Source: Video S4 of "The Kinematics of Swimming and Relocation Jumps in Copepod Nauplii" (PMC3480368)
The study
The authors use high-speed video to describe how the nauplii (larvae) of three marine planktonic copepods move, tracking the body and the three pairs of appendages used for motion: antennules (A1), antennae (A2) and mandibles (Md).

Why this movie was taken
It gives example swimming sequences, as opposed to relocation jumps, of Temora longicornis. Six clips follow one another, with listed body lengths 0.274, 0.215, 0.170, 0.168, 0.331 and 0.350 mm (excluding the caudal armature). Untreated cultured nauplii were filmed at 16°C in 60 ml bottles of sea water containing suspended algal prey (Rhodomonas salina or Heterocapsa triquetra; which one is not stated for each clip). Transmitted halogen light, greyscale, no stain or fluorescent marker. Recorded at 2000 or 2200 frames per second, played 50 times slower than real time; many frames in the file are repeats. No clock or scale bar is visible in the frames supplied; body length can serve as scale. View and orientation differ between clips, and the direction of gravity is not stated.

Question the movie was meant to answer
How do the appendages move during swimming, and how does the body move with them?

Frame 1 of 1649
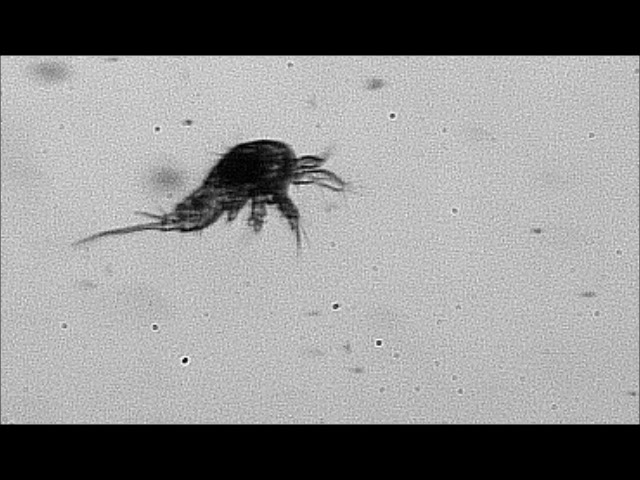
This is a Temora longicornis nauplius, a crustacean larva that drives its whole body with three pairs of limbs on the front half: uniramous antennules (A1) and two-branched antennae (A2) and mandibles (Md). At about a quarter of a millimetre, it lives where viscosity matters as much as inertia or more, so it can coast very little. One limb pair simply moving back and forth would then undo most of its own progress. Known ways out are to beat the pairs out of phase (modelled for nauplii in PMC8268059), or to push more water on the backward power stroke than on the forward recovery stroke, with limbs and setae spread for one and folded or turned edgewise for the other. In Temora nauplii the beating limbs are also known to draw in a feeding current (PMC3483301). The movie probes how the limb strokes are ordered and how the body responds within each beat, which the eye cannot resolve at normal speed.

Here the larva is seen roughly side-on, ventral limbs lowered. Slender setose limbs reach forward of the head, while stouter ones hang below the body, so the limbs are not all folded back as they would be at the end of a jump's power strokes. The tapered hind body bends ventrally and trails a long caudal spine. Some of the small suspended particles are probably algal prey. One frame cannot show stroke direction, and overlap makes A1 and A2 hard to assign.

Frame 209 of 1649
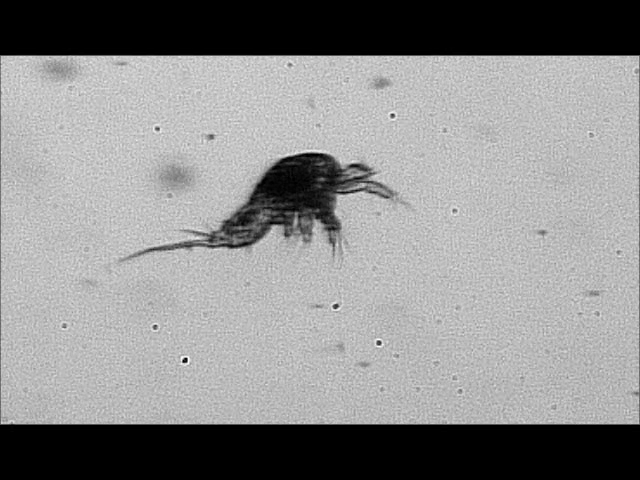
The nauplius swims through about five full beats by alternating its limb pairs, and it moves by surging and slipping. The stout front ventral limb, probably A2, reaches from below the head to well forward, then sweeps back to hang downward with its setae spread. Each backward sweep drives the body headfirst by about 30 µm, and each forward reach drags it back by about 13–23 µm. The net gain along the body is thus only about a quarter of a body length, roughly 70 µm, while in-focus particles nearby stay put. A2 is probably the main source of thrust, and drag at this size reverses the body as soon as A2 starts to recover. The head dips ventrally by about 4° in each recovery and lifts in each push, as expected if the main force acts ventral to the body's centre.

The shorter limb behind, probably the mandible, does the opposite: it lies farthest back while A2 reaches forward and moves up close behind it as A2 comes down. Counter-phase beating lets one pair push while another recovers, unlike a jump's successive power strokes, but the slips show that the mandible's push does not cancel A2's recovery drag.

The two slender front limbs, probably the A1s, swing much less. One stays extended; the other shortens and re-extends once per beat, perhaps by tilting or rotating out of plane.

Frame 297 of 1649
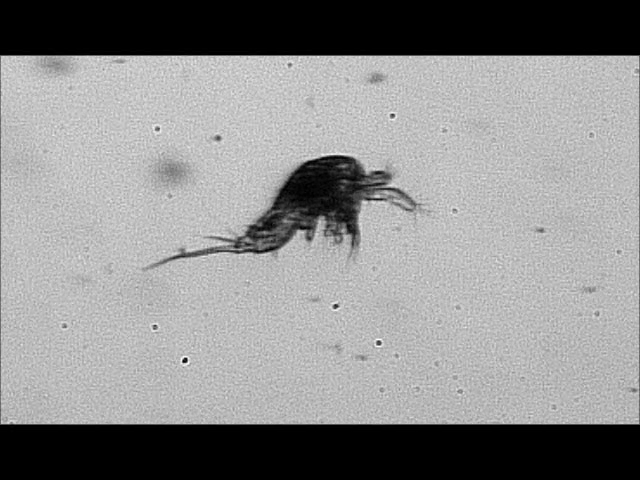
The nauplius completes two more beats at the same tempo and makes its headway in steps. A2 swings from hanging downward to reaching forward, then beats down and back with its setae spread. The body surges by nearly 30 µm as A2 beats back and loses about 20 µm as A2 recovers, so each beat nets only about 10 µm, less than in the first beats. The head again dips ventrally in recovery and rises in the push. This fits A2's backward beat as a main source of thrust, with drag checking the body as soon as thrust falls.

The mandible again lies back while A2 reaches forward, but its stroke does not offset A2's recovery. One front limb, probably A1, shortens midway through each recovery and re-extends as A2 begins to push, so it follows the rhythm, while the other stays extended and only its tip flexes.

A particle behind the back creeps forward, perhaps drawn along by the larva's flow. Blurred particles ahead drift the other way, but they move in unison far from the larva, so they probably report slow motion of another water layer rather than its feeding current.

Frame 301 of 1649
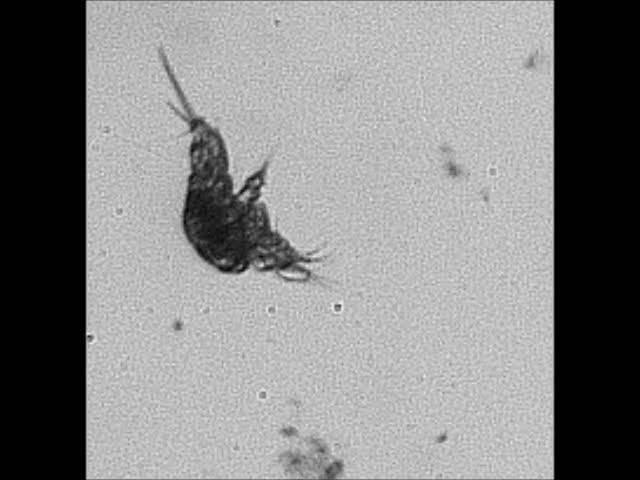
The movie has moved to a second Temora nauplius, so the change in posture and heading is a new animal, not a turn by the first. If the clips follow the listed order, this larva is about 0.215 mm long against 0.274 mm, probably an earlier stage. Being smaller, it would feel viscosity more strongly at a given speed and coast even less when thrust falls.

It too is seen roughly side-on, back convex and hind body curved ventrally, with the caudal spine trailing. The front limbs, probably A1 and A2 overlapping, reach forward beyond the head with their setae. One limb behind them, probably the mandible, stands apart and slants backward from the ventral side. That separation matches the first larva's phase with A2 forward and mandible back, so both may share a counter-phase rhythm. A single pose cannot show whether either limb is pushing or recovering, or whether the body is advancing.

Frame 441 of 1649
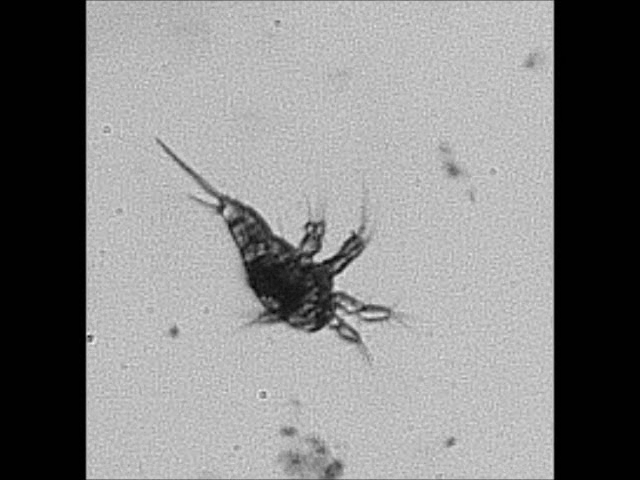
The second nauplius uses the same alternating stroke through five beats, at a faster tempo than the first, which supports the shared counter-phase rhythm. A2 separates from A1 and sweeps back to just in front of the mandible with its setae fanned, then recovers forward as the mandible swings tailward. By the end, A2 is back again with the mandible close behind it.

The body advances about 0.6 body length (roughly 130 µm if this is the 0.215 mm larva). Each backward A2 sweep gives a surge of about 35–50 µm, and each recovery costs about 16–22 µm. Thrust therefore seems to come mostly from A2, with the mandible's push too weak to cancel recovery drag, though this larva keeps more of each surge than the first did.

The larva also turns 20–25° toward its ventral side, mostly during A2's recoveries. Recovery drag and the mandible's stroke therefore probably tilt the head ventrally more than A2's push tilts it back. A second A1 and a limb beyond the back come into view, so it has probably rolled too, making some apparent limb angles unreliable.

The A1s stay mostly forward but alternate between broad blades and narrow points, the two out of step in this view. That fits left and right A1s rotating in opposite senses, as reported for Temora nauplii (PMC3483301).

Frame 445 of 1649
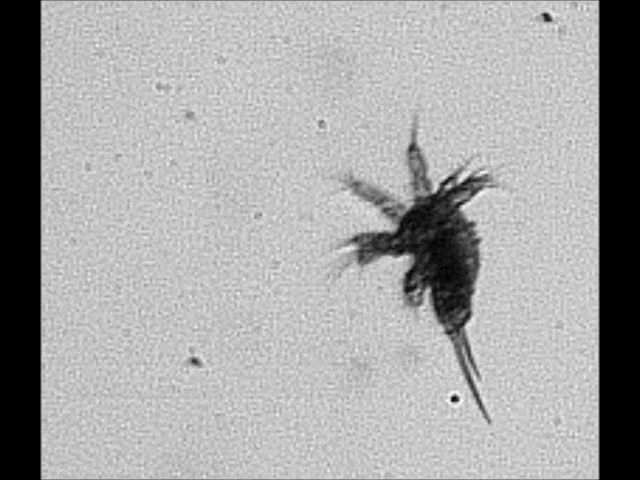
The movie has cut to a third Temora nauplius, so the reversed heading is a new animal and not a turn. In the listed order it would be the 0.170 mm larva, the smallest so far and close to the mean length reported for stage NIV, the fourth of six naupliar stages (0.166 mm, PMC3483301). For a given speed, viscosity would govern its motion more than in the first two, leaving it even less coasting between strokes.

It is seen obliquely, with limbs showing on both sides of the trunk. Two slender limbs spread from the head are probably the A1 pair. The stout setose limb at right angles to the body on the ventral side is probably A2, and the branched limb beyond the back is probably its partner. The mandible lies folded back along the trunk. The mandible is thus behind A2, as expected if the alternating rhythm is shared. A single pose cannot show which limb is pushing, or whether the body is advancing.

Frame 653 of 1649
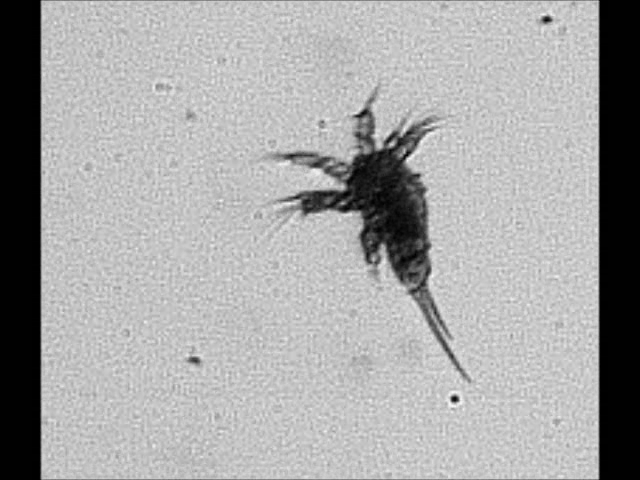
The third nauplius swims by the same counter-phase stroke, making six surges and slipping back after each. It gains about half a body length (roughly 80 µm if this is the 0.170 mm larva) while nearby particles barely move. Each backward sweep of A2 carries the body 25–28 µm headfirst, and each recovery takes back about 11–15 µm, so A2 again appears to supply most of the thrust. The mandible stands out behind A2 when A2 is back, then swings tailward and folds against the trunk as A2 reaches forward.

A2 changes shape with the stroke. It looks narrow, with its branches stacked, as it sweeps back, and shows both branches and trailing setae as it recovers. Because the sweep lies largely in the plane of view, the limb is probably turned broadside to the water in the push and slices back edgewise, which would make the two strokes unequal. The A1s swing the other way, spreading as A2 recovers and closing forward as it pushes.

The larva turns about 8–10° toward its ventral side, in small steps during recoveries that are only partly undone by each push.

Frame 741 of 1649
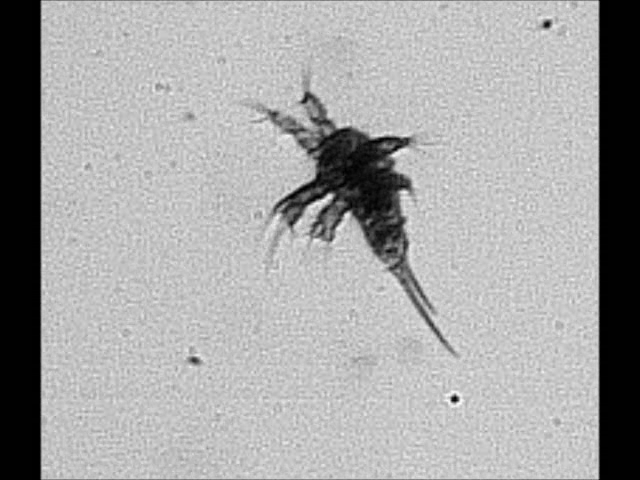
The third nauplius keeps the same rhythm for nearly three more beats, and its left and right limbs beat together. When the ventral-side A2 lies back, its partner beyond the back is also swept tailward. The mandible then stands out close behind A2, and its partner shows at the opposite flank; when A2 reaches forward again, the mandible folds back along the trunk.

The feathering repeats on both sides. The A2s are narrow bundles during the backward push and show spread branches and trailing setae during the forward recovery, so the spread look here marks a limb seen face-on while slicing forward, not the power stroke. The body moves headfirst by about 24 µm each time the narrow A2s go back and slips about 13 µm as they return, a net gain of about a quarter of a body length (roughly 45 µm if 0.170 mm). This again supports A2's leading role.

The two A1s spread while A2 recovers and converge while it pushes. One of them shows a broad blade with fanned setae during A2's push and a narrow point in recovery, so the A1s rotate as well as swing and are not passive props, though their thrust is unclear. The slow ventral turn continues by about 4°.

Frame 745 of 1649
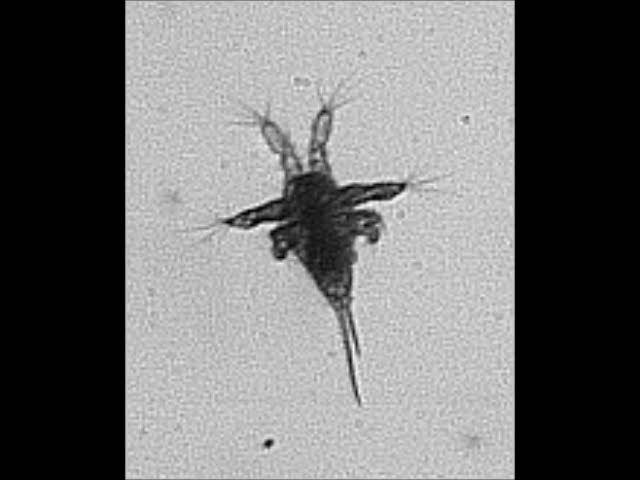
The movie has cut to its fourth clip, so the change in heading and view is not a turn by the third nauplius. By the listed order this larva is about 0.168 mm long, virtually the same size as the third and with a similar pair of unequal caudal spines. It is therefore probably at the same stage, near NIV by length (PMC3483301), and could even be the same individual filmed again.

It is seen nearly from its dorsal or ventral face, which separates the limb pairs: A1s spread forward in a V, A2s straight out at right angles to the body axis, mandibles curled tailward just behind them. Left and right limbs mirror each other, supporting paired beating; matched strokes would cancel sideways forces and help keep the larva straight. Its A2s look narrow while its A1s are broad blades with fanned setae. In the third larva, narrow A2s went with the backward push, so the A2s here may be pushing or have just finished. One pose cannot show stroke direction or progress, and ventral pitching will be hard to see from this angle.

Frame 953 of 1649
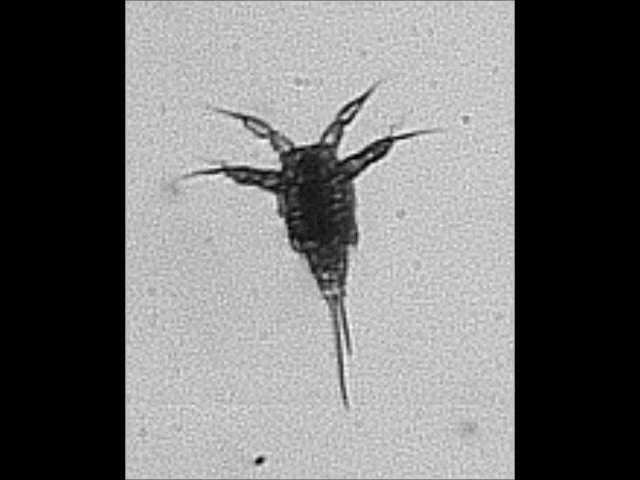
The fourth nauplius beats six times with left and right limbs matched, but keeps little of each surge. As the A2s sweep from slanting forward to straight out at the sides, the body moves about 19 µm headfirst; as they return, it slips back 12–13 µm. Each beat nets only about 6 µm, roughly 0.17 body length in all. The mandibles unfold from the trunk late in A2's push, then sweep tailward against the trunk as A2 recovers. The A1s swing with the mandibles, spreading as A2 recovers and closing to a narrow V as A2 pushes.

This face-on view shows feathering most clearly. The A2s are narrow as they sweep back and show both branches with trailing setae as they return. The A1s are narrow as they spread and broad as they close forward. A limb seen edge-on while moving in this plane meets the water broadside, so each pair probably pushes with its full face and returns edgewise, with A1 and mandible pushing while A2 recovers. Setae on A1s and A2s gather to points only briefly as the A2s turn from recovery to push.

A particle behind the larva is driven about 23 µm tailward, mostly in steps as the mandibles sweep back. Such a beat moves water about as far as it moves the animal, as a feeding current would. The trunk also looks longer by the end, so the body has probably tilted slightly into the plane of view.

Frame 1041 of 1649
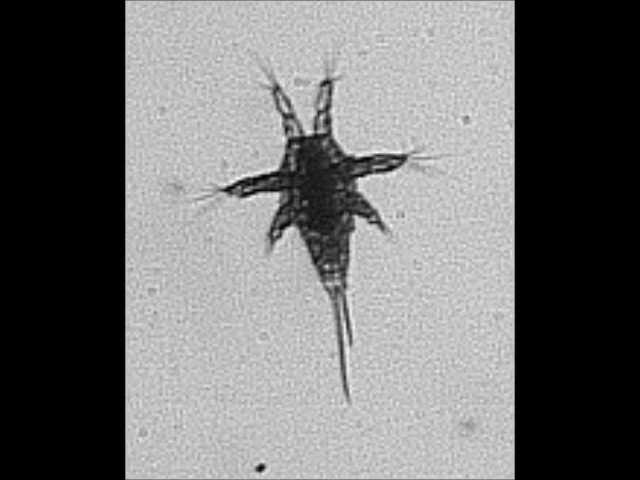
The fourth nauplius makes two more beats with almost no net gain, then stops. In both, the A2s sweep from forward to sideways, the mandibles fold back while A2s are forward and stand out from the flanks when A2s are back, and the A1s spread and converge in opposition to A2. The body surges about 16–19 µm with each push; the slip between them cancels the first surge completely. Thrust and recovery drag are thus nearly balanced.

After the last push, the limbs hold almost still for roughly the length of a full beat: A2s swept out sideways, mandibles halted partway through their tailward stroke, A1s in a narrow V. Only the A1 setae change, gathering to points and then fanning a little. The larva has therefore paused, not merely been caught at one phase. The body does not coast forward but creeps back by about 6 µm, as expected if viscosity ends motion almost at once; the last bit of limb movement, slow sinking or slight background flow could explain the creep.

The particle behind, which moved tailward with each beat, nearly stops once the limbs do. Its earlier motion was therefore driven by the beating limbs and not by general drift of the water.

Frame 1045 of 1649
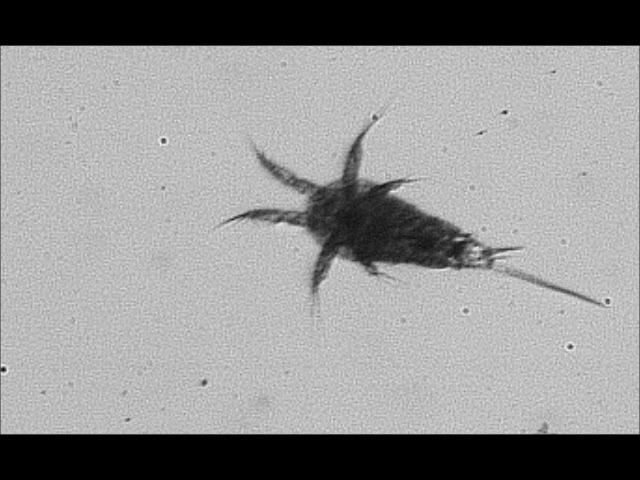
The movie has cut to its fifth clip, so the new heading and larger trunk belong to another recording, not to a turn or growth of the fourth nauplius. In the listed order this larva is about 0.331 mm long, nearly twice the previous one. Its bulky hind body, with several short caudal spines beside one long one, also fits a later naupliar stage. At a given speed, doubling length halves the relative weight of viscosity, so it may coast slightly further between strokes and lose less ground in recovery.

It is seen obliquely, with A1s reaching forward, A2s out at roughly right angles to the trunk, and a mandible angled tailward, its partner mostly hidden but for a tip at the opposite flank. The same limb plan thus persists despite the size difference. Most limbs taper to narrow points, as if setae are gathered for recovery, but tilt could mimic this. One pose cannot show stroke direction or progress.

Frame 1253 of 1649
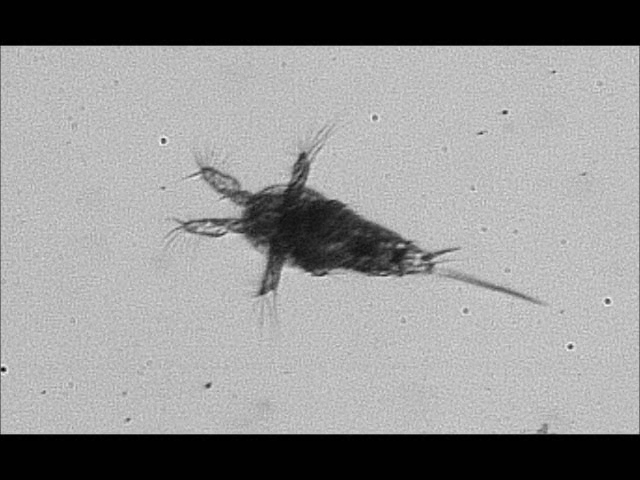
The fifth nauplius starts from rest and then swims steadily headfirst. At first its limbs and body hold still. Then the A2s move slightly further back while the mandibles swing out from the flanks, nudging the body about 10 µm forward; the A2s next reach forward as the mandibles sweep tailward, and the body slips back. Full beats follow. Each A2 push gains 34–40 µm and each recovery costs only about 10–14 µm, so the larva gains about a third of a body length (roughly 110 µm if this is the 0.331 mm larva) with a heading change of only 2–3°. Nearby particles hold still, so this is true translation. It loses about a third of each surge, a smaller share than the other larvae so far, which its larger size might explain.

Left and right limbs again match. The A2s are straight and narrow as they sweep back, with the mandibles folded against the trunk at first. The A2s then curve and trail their setae tailward as they come forward, as water would bend them in recovery, while the mandibles, now standing out, swing tailward. The A1s turn with the beat: broad paddles with fanned setae as they close forward during A2's push, narrow and pointed as they spread during A2's recovery. As in the fourth larva, the blade probably slices edgewise on the way forward and meets the water broadside on the way back, so any A1 thrust would come while A2 recovers.

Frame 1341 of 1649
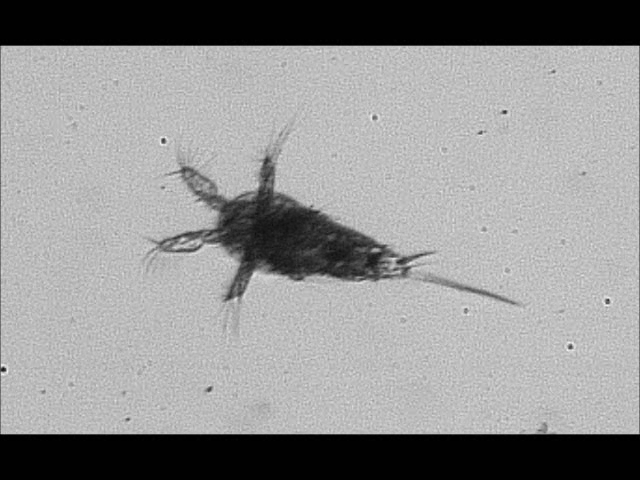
The fifth nauplius repeats one limb cycle about twice, and its headway falls in a particular part of it. The A2s are seen first straight out to the sides with setae spread, then curved with setae trailing tailward, then bent forward, then straight out again. Each sweep from forward to sideways carries the body about 40 µm headfirst, and each forward reach drags it back about 13 µm, a net gain of nearly 30 µm per beat. This supports A2's backward sweep as the main source of thrust and shows that even this larger larva cannot coast through recovery.

The mandibles stand out from both flanks while the A2 setae trail, swing tailward as the A2s come forward, and fold against the trunk during A2's push. Their backward stroke probably offsets some recovery drag. The A1s broaden and fan their setae during the push, while they close forward, and narrow as they spread in recovery, again feathering in rhythm. With its blade apparently turned edgewise on the way forward, A1 probably adds little to A2's push and may instead help the mandible.

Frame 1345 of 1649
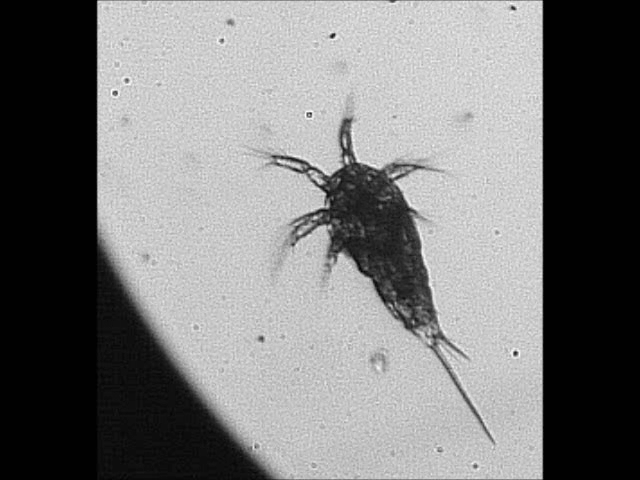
The movie has cut to its sixth clip, so the steeper heading and new limb positions belong to another recording, not to a turn by the fifth nauplius. In the listed order this larva is about 0.350 mm long, the largest but only slightly longer than the fifth. It has a similarly bulky hind body, with one long caudal spine beside short ones, so it is probably also a late naupliar stage facing a similar balance of viscosity and inertia.

It is seen obliquely. Two slender limbs at the head are probably the A1s, with a branched A2 on each side behind them. One mandible angles tailward close to the trunk, and only a tip of its partner shows at the opposite flank. The nearer A2 curves, and its setae trail tailward, as water would bend them during a forward recovery, matching the fifth larva's recovery pose. Tilt could give the same look, and one pose cannot show stroke direction or progress.

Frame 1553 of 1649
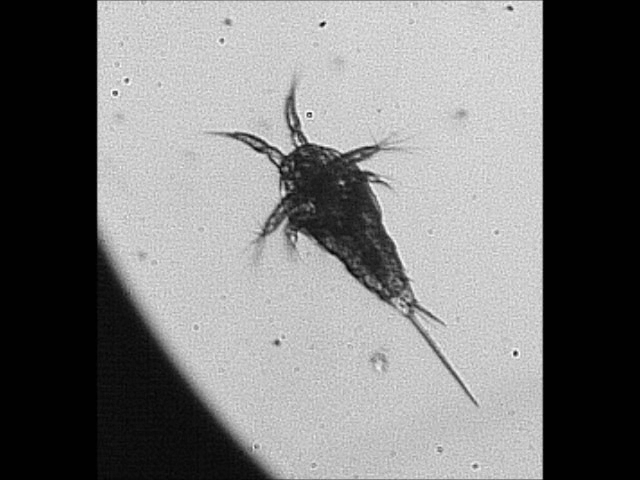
The sixth nauplius swims headfirst in six surges, each followed by a slip. As the A2s sweep back, straight and with setae spread, the body gains about 20 µm; as they return, curved and with setae trailing, it loses about 10 µm. The net gain is about a fifth of its body length (roughly 75 µm if it is the 0.350 mm larva). The larva thus keeps rather more than half of each surge, and even at this size A2's recovery reverses the body at once.

The mandibles stand out from both flanks as the A2s finish their push, then sweep tailward and fold as the A2s come forward, the counter-phase relation seen in the other larvae. The A1s swing only a few degrees, opposite to A2, and turn between broader blades in A2's push and narrower points in its recovery.

The larva turns about 6° toward the flank with the nearer A2, a little more with each recovery. One particle beside the hind body drifts mainly sideways, while another ahead moves along with the larva, probably in flows set up by the beating limbs and advancing body.

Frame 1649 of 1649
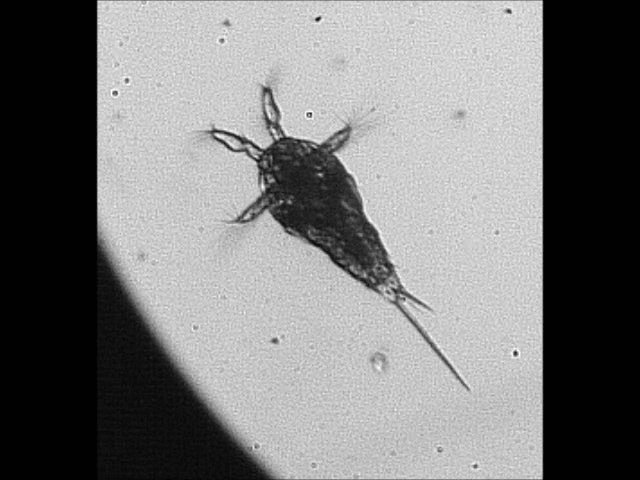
The sixth nauplius continues the same two-step stroke for nearly three more beats, surging and slipping. Whenever the A2s go from forward to swept back with setae spread, the larva surges headfirst by about 21 µm; whenever they return forward it slips back by about 8 µm. A2's push again outweighs recovery drag, leaving a net gain near a tenth of a body length and a further turn of about 3°.

The mandibles stand out at both flanks when the A2s are back, then fold tailward as the A2s come forward with setae trailing. Their push probably limits the slip without cancelling it. The A1s broaden during A2's push and are narrower in recovery.

By the end, the A2s point sideways with setae spread and the mandibles are tucked in, as in the middle of a push, and the body is moving forward. The rhythm recurs across stages, with inertia too weak at any of these sizes to bridge recovery.

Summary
Temora nauplii swim by beating three limb pairs out of phase. The A2s sweep tailward and the body surges; as the A2s reach forward, the mandibles swing tailward, the A1s spread, and the body slips back in every beat. Limbs also turn with the stroke, probably broadside to the water when pushing and edgewise when returning. Viscosity stops or reverses the larva almost as soon as net thrust falls.

Times are movie frames, because the file's playback rate is not stated. Clip 1 (1–297) made seven beats, surging about 30 µm and slipping 13–23 µm. Clip 2 (301–441) made five faster beats, gained about 0.6 body length and turned ventrally. Clip 3 (445–741) made nine surges and gained about three quarters of a length. Clip 4 (745–1041) made eight beats with little gain, then paused from about 1009. Clip 5 (1045–1341) began moving at about 1063 from rest, then gained nearly 30 µm per beat. Clip 6 (1345–1649) gained about 12 µm per beat. A beat lasts about 30 frames in clip 2, 34–36 in clips 3, 4 and 6, about 40 in clip 1 and 47 in clip 5. If the file plays at 30 frames per second, that is roughly 30–50 beats per second, of the same order as the 30 Hz reported for the feeding current of this species' nauplii (PMC3483301).

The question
The movie answers the question well for stroke order and body motion. A2 beats against mandible and A1 in all clips, and left and right limbs move together where both are visible (clips 3–6). The body surges as A2 goes back and slips as A2 recovers, in every full beat, so A2 is probably the main source of thrust. Mandible and A1 probably push during A2's recovery and limit the slip without cancelling it. The same order, with A1 rotating about its own axis, is reported for feeding Temora nauplii (PMC3483301). The head lifts dorsally in A2's push and dips ventrally in its recovery (clip 1, about 4°). Absolute speeds, and how much thrust A1 and mandible give, remain unresolved.

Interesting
1. The A1s and A2s feather. In the face-on view (745–1003) A2 is narrow going back and spread coming forward, while A1 is narrow spreading and broad closing forward; clips 3, 5 and 6 show parts of the same pattern. I am fairly sure of the timing, less of the force, because limb orientation is inferred from one view. Two-camera tracking and flow measurement around A1 would test whether A1 brakes A2's push or helps the mandible.

2. The share of each surge lost in recovery does not simply follow size: about two thirds in the 0.168 mm larva and 0.6 in the 0.274 mm one, under half in the 0.170, 0.215 and 0.350 mm ones, a third in the 0.331 mm one. The 0.168 mm larva also drove a particle about 33 µm tailward over its clip, slightly farther than it advanced itself, and the particle nearly stopped when the limbs did (745–1041). Some beats may thus pump water for feeding rather than move the body. Confidence is moderate for the flow, low for its purpose. Comparing larvae with and without algae would separate these.

3. Turning differs: about 20–25° ventrally in clip 2 and 12° in clip 3, about 9° in clip 6, and 3–5° in the others. In clips 2 and 3 it builds up mainly during A2's recovery. Unequal tilting by push and recovery could curve the path and keep a larva within a food patch. Confidence is low, because orientations differ and pitching is hidden in some views. Three-dimensional paths at each stage would test it.

